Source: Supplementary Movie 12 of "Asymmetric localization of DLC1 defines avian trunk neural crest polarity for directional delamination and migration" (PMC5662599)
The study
The authors use chick embryos and cultured neural tube explants to ask how trunk neural crest cells orient and migrate, testing the small GTPase RHOA, the RhoGAP DLC1 (which can switch RHOA off) and the DLC1-binding scaffold protein NEDD9.

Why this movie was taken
It belongs to a set testing altered NEDD9 and DLC1 function. A cell from an electroporated explant, cultured on fibronectin with beads soaked in the chemoattractant SDF-1, carries a single-chain RHOA FRET biosensor. Treatment is probably NEDD9 overexpression; it could instead be NEDD9 plus dominant-negative DLC1 (DN-DLC1). Single panel, confocal. Pseudocolour shows the FRET/CFP ratio, a readout of RHOA activity; no colour key is visible, but warm colours conventionally mean higher. Labels in the last frame mark "Back", "Front" and "SDF-1 direction" (arrow). That frame shows the same cell image as the first, so the file may replay or return to a still. Other FRET movies here use 38 s intervals; not confirmed for this one. Scale bar length is not printed (20 µm in the related figure).

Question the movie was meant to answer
Under this treatment, where in the cell is RHOA active over time, and how do cell shape and position behave with SDF-1 present?

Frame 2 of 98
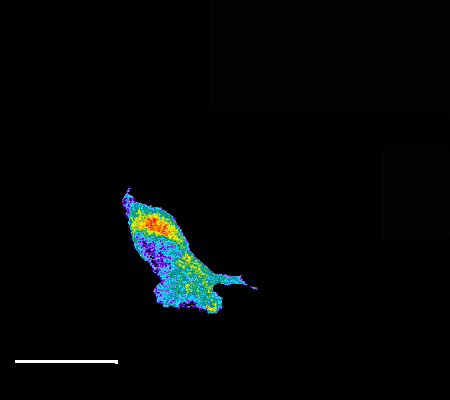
This trunk neural crest cell has left its neural tube explant and is gripping fibronectin, with SDF-1 available as an attractant; in chick, the SDF-1 receptor CXCR4 is crucial for migration of sympathetic ganglion precursors [PMC7847855]. To move, such a cell extends actin-rich protrusions at its front and contracts actomyosin at its rear. RHOA-GTP drives that contraction through ROCK and myosin II, though in fibroblasts it is also active at protruding edges [PMC4766498]. DLC1 speeds GTP hydrolysis on RHOA [PMC9378701], so wherever NEDD9 holds DLC1 could become a zone of low RHOA activity. The opening card names the condition "Nedd9 (with SDF-1)", so the cell most likely carries extra NEDD9. The experiment asks whether this changes where RHOA is active and whether the cell keeps a direction.

The cell is already polarised in both shape and signalling. One end tapers to a thin tip, while the other spreads into lobes and sends out a slender side process. On the opening card's ratio key (1.0 to 2.0, warm meaning high), the biosensor reports the strongest RHOA activity in a band across the body near the tapered end, set back from the tip, beside a zone of low activity. The spread end is mostly low to intermediate, with a small hotspot in one lobe. This pattern would suit a contractile rear behind a protrusive front, but a single frame shows no movement, so which end leads is still a guess.

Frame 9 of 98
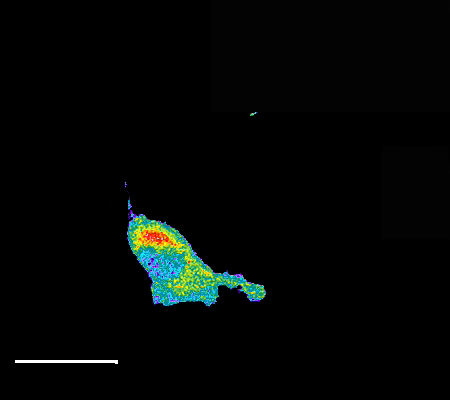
The cell is hauling in its tapered end, so that end is behaving as a rear, as the first note guessed. Its tip briefly spreads into a small low-ratio ruffle, then thins to a broken thread as the body draws away, which looks like a retraction fibre still stuck to fibronectin. The high-RHOA band stays just inside this withdrawing edge and moves with it, by about a ninth of the scale bar, fitting ROCK-driven myosin contraction there, though the ratio alone cannot show that RHOA causes the retraction.

The spread end barely advances, so the body shortens more than it travels. Its lobes merge into a straighter edge and the lobe hotspot fades. Meanwhile the side process thickens and its wispy tip swells into a rounded lobe, so protrusion is now concentrated there. RHOA activity rises in that lobe while it swells, peaking at frame 8 and dropping back to intermediate by frame 9. Such a pulse could belong to protrusion itself: in fibroblasts, fibronectin-induced protrusions can carry high RHOA activity [PMC4766498]. The low zone beside the band becomes rounder and less low; it may be the nucleus, in which case it would not mark local RHOA inactivation by DLC1.

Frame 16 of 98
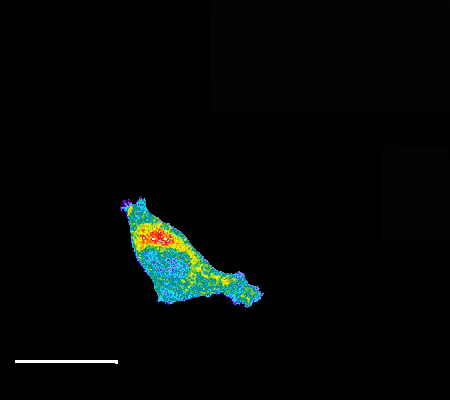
The cell stops retracting its rear and protrudes there again, so the earlier reading of this end as a committed rear was too firm. The leftover thread thickens first, then a ragged, low-ratio fringe spreads beside it. By frame 13 this has filled into a broad, two-pronged protrusion, which then stalls and shrinks. RHOA activity in it climbs toward intermediate as it fills, with a small hotspot at its tip that is brightest in frame 13, just before it shrinks. New actin assembly along membrane still anchored to fibronectin would explain the regrowth, and local contraction might explain why it stalls, though a hotspot this small and brief is weak evidence.

The high-RHOA band barely moves while the edge grows out ahead of it, so it is not simply tied to the withdrawing edge. It keeps its place beside the probable nucleus, and could be a perinuclear pool rather than a rear cortical one.

At the opposite side, the side process widens and its base merges with the spread end, while a streak of raised RHOA activity now links the band to it. With protrusions at both ends and the body almost stationary, the cell lacks a stable front–rear axis here. Whether extra NEDD9 favours this, or crest cells do it anyway, one cell cannot say.

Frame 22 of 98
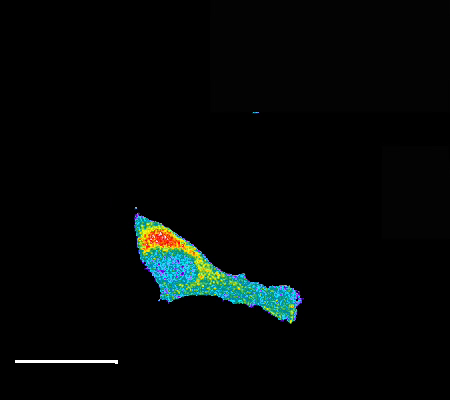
The cell settles the contest between its two ends: the side process becomes the only large protrusion, while the opposite end withdraws. That makes the missing axis of the last note transient rather than a lasting defect. The two-pronged fringe collapses first, by about frame 18, leaving a pointed tip that sheds a small fragment, probably a retraction fibre remnant. The side process meanwhile throws out a thin spike, widens behind it, and by frame 20 pushes forward as a blunt lobe that then fans out. Filopodial probing followed by branched-actin spreading would fit this sequence.

RHOA activity within the process falls back to mostly intermediate or low as it lengthens, and the streak linking it to the band fades. Small patches of raised ratio appear at its far edge by frames 21–22, perhaps RHOA active at the protruding margin. The strong band and probable nucleus hardly move, so the cell is stretching forward more than translocating, and contraction has not yet carried the body after its front.

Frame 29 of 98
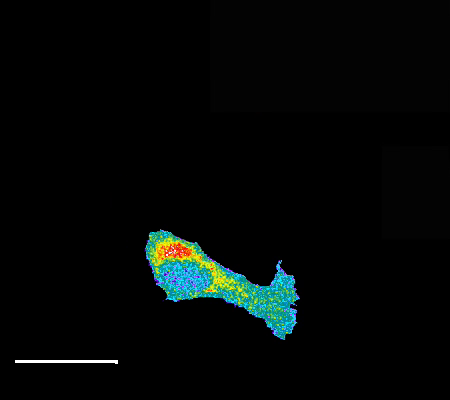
The cell now brings its body up behind its front. The rear stays pinned by a fine thread until about frame 25. Once that thread disappears, the pointed end pulls in faster and rounds into a blunt edge, as expected if a last fibronectin adhesion let go under tension. The probable nucleus and the strong RHOA band shift together toward the process by roughly a sixth of the scale bar, so stretching has given way to real translocation. The low zone travels as an intact oval, which strengthens the nuclear reading.

The front stops advancing straight ahead and turns instead. It spreads sideways into two horns with a notched margin between them: one narrows to a spike, while the other pushes out by nearly a fifth of the scale bar between frames 27 and 29. New protrusion is therefore turning away from the line of the process, perhaps in a search for direction. The ratio there stays low to intermediate, and the raised patches at its far edge do not persist, weakening the idea of sustained RHOA activity there. Raised activity instead strengthens beside the nucleus and into the neck, where contraction could help draw the body forward, though a perinuclear pool remains possible.

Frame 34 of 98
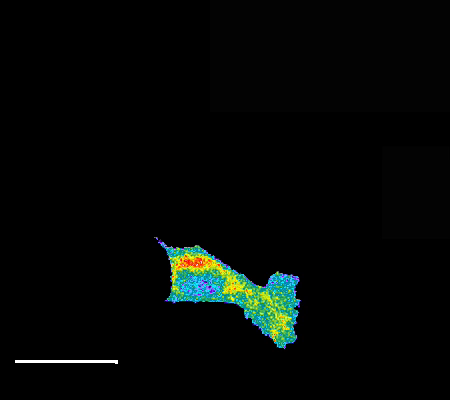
The cell keeps drawing its body toward its front and shortens as it translocates. The nucleus and strong RHOA band move forward together by roughly a fifth of the scale bar, while the front's broader horn extends only about another eighth, until frame 32, and then stops. The rear interrupts its withdrawal with a small, low-ratio bulge beside the nucleus, which is gone by frame 34. The rear edge is then concave between two corners, as expected if contraction pulls against remaining adhesions. A thin rim of raised RHOA activity now lines that edge, fitting rear cortical contraction, though one frame is weak evidence. The thread at one corner could be a retraction fibre previously too faint to register, or a new filopodium.

The front closes its notch into one broad margin, and its narrow horn rounds into a lobe. From frame 32, as extension stops, RHOA activity rises within it, forming by frame 34 a patchy streak from neck toward the other horn, set back from most of the edge. The front is therefore no longer uniformly low in RHOA activity. In fibroblasts, RHOA activity reappears at the leading edge when a PDGF-driven protrusion stalls [PMC4766498]; this rise has similar timing but lies inside the front, so contraction behind the protrusion is another reading.

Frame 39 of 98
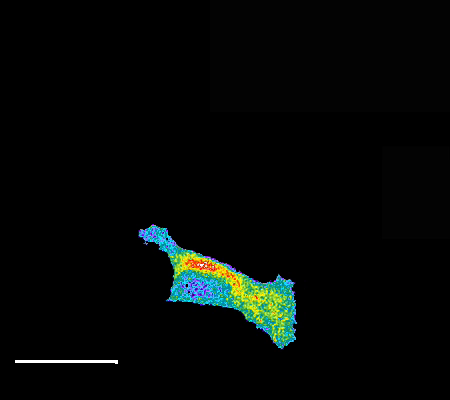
The cell stops translocating and protrudes again from its rear, so its polarity slips a second time. The thread at the rear corner thickens and lengthens outward, becoming a blunt lobe about 0.4 of a scale bar long by frame 37, then stalls. This favours the new-protrusion reading over a passive retraction fibre, although actin may be assembling along an old one. The lobe stays mostly low in RHOA activity, apart from a brief rise at its tip in frame 38.

The raised rim along the concave rear edge fades after frame 35, once the lobe has already begun growing. Loss of rear RHOA activity therefore probably did not trigger the protrusion, though it may have let it expand.

The nucleus hardly moves, and the front gains no ground as its rounded lobe flattens to a spiked corner. RHOA activity in the front does not fall back: the streak spreads into diffuse activity that stays raised, with a small hotspot at the front's base in frames 37–38. The strong band meanwhile extends around the nucleus toward the neck. Highest RHOA activity thus stays beside the nucleus whichever end protrudes, supporting a perinuclear pool.

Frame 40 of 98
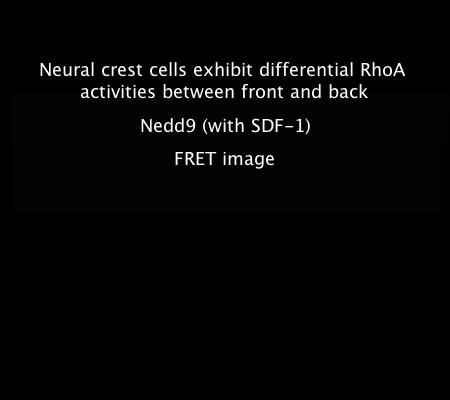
No new cell behaviour is shown, because a title card interrupts the recording. The cell was last seen protruding at both ends, with its strongest RHOA activity beside the nucleus, and whether it regained a single front is unknown.

The card again names the condition as "Nedd9 (with SDF-1)", without DN-DLC1. The cell's own DLC1 should therefore still be able to switch RHOA off. Extra NEDD9 would more probably recruit DLC1 and sharpen low-RHOA zones than blur them, but the movie does not report where either protein is.

The card also states the authors' reading, that RHOA activity differs between front and back. The band's position nearer the rear during translocation fits this: at frame 30 the rear third of the cell averaged a ratio of about 1.44 against 1.32 in the front third. By frame 39 this had gone, with about 1.38 in the rear third, which then included the low-ratio lobe, and 1.41 in the front third. The difference is therefore not fixed, and a perinuclear pool could contribute to it.

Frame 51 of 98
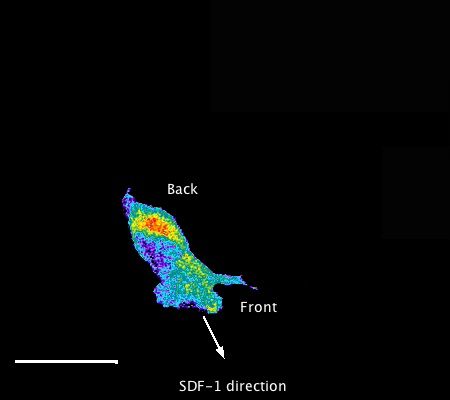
The cell has not snapped back to its starting state: this is its opening image shown again with labels, so the interval adds no behaviour, but it does relate the polarity to SDF-1. The authors call the tapered end, with the strong RHOA band just inside it, the back, and the lobed end the front, supporting the first note's guess. The cell's long axis lies close to the SDF-1 direction, as expected if attractant sensing, probably through CXCR4, helped orient it, though one cell cannot show this.

The side process that later became the dominant protrusion starts out roughly 50 degrees off that direction. The advance was accordingly only partly aligned with the attractant: over frames 2–39 the RHOA band beside the nucleus moved about 23 degrees off the arrow and the whole-cell centre about 36 degrees. The front's late horn, however, grew about 30 degrees off on the other side, so the front turned toward the arrow and past it.

RHOA activity is not simply high behind and low ahead. The rear tip is low, and a small hotspot sits in the lobe nearest the arrow, possibly RHOA active at a protruding margin. The low oval between band and front is still probably the nucleus, not a DLC1 zone.

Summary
This neural crest cell moves in stages: it extends and anchors a front, then pulls its body after it. In other cells, RHOA-GTP drives such contraction through ROCK and myosin II, and DLC1 switches RHOA off. Both title cards name the condition "Nedd9 (with SDF-1)", most likely NEDD9 overexpression.

Over frames 2–9 the tapered rear retracts. By frames 10–16 it protrudes again, while the opposite side process widens. Over frames 16–22 the rear fringe collapses and the process becomes the single large front. The nucleus and strong RHOA band then follow it, clearly by frame 29 and further by frame 34, while the front sends one horn sideways until frame 32. Over frames 34–39 the rear sends out a new low-ratio lobe and translocation stops. The low-ratio oval, probably the nucleus, ends about half a scale bar from its start. Frames 40–50 are a title card, frames 51–61 hold the opening image (labelled from 51), and frames 62–98 replay frames 3–39. At an unconfirmed 38 s per frame, the sequence would last about 23 minutes.

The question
The movie answers this partly. On its ratio key (1.0 to 2.0), RHOA activity is strongest beside the nucleus on its rear side (frames 2, 16, 29), with weaker activity at most edges. The front is mostly low to intermediate at frame 29 but higher at frame 39, when the front third (about 1.41) is no longer below the rear third (about 1.38). The front–back difference is thus clear during translocation but not fixed. Cell shape alternates between one front and protrusions at both ends (frames 16, 39). The body moves about 20–35 degrees off the labelled SDF-1 direction, so net movement is partly toward it.

For comparison, the control cell of Movie 7 keeps its rear third highest throughout, with strong activity beside its nucleus and a front that extends roughly along the arrow. The Nedd9-MO cell of Movie 10 hardly travels, and its weaker peak (about 1.6 against 1.8–1.9 here, on the same key) lies around the nucleus at mid-cell. The present cell resembles the control more than the knockdown, but these are single cells, and no SDF-1-free NEDD9 cell was compared.

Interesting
First, the strong RHOA band keeps its side of the nucleus while the cell's long axis turns, ending along the nucleus's flank (frames 2, 39). Similar activity beside the nucleus in the control cell and in the DN-DLC1 plus NEDD9 cell of Movie 11 suggests it is not peculiar to extra NEDD9. It could be a pool near the Golgi or centrosome rather than rear cortical activity. I am fairly sure of the pattern, less of its meaning. Golgi and centrosome markers, with a mutant biosensor that cannot respond to RHOA loading to exclude artefact, would test it.

Second, the rear twice protrudes from a thread or corner (frames 10–16, 34–39). The Movie 11 cell also grows a low-ratio rear lobe from a thread, whereas the control keeps a thin tail. Threads still bound to fibronectin could seed actin assembly. The protrusions are clear; the mechanism is a guess. Imaging actin and paxillin, or cutting threads by laser, would test it.

Third, RHOA activity rises in the front from frame 32, just as its horn stops extending, and stays raised. RHOA could restrain protrusion or respond to tension. The near-coincidence is suggestive but does not show which comes first. Local optogenetic RHOA activation, or ROCK inhibition, would separate these.

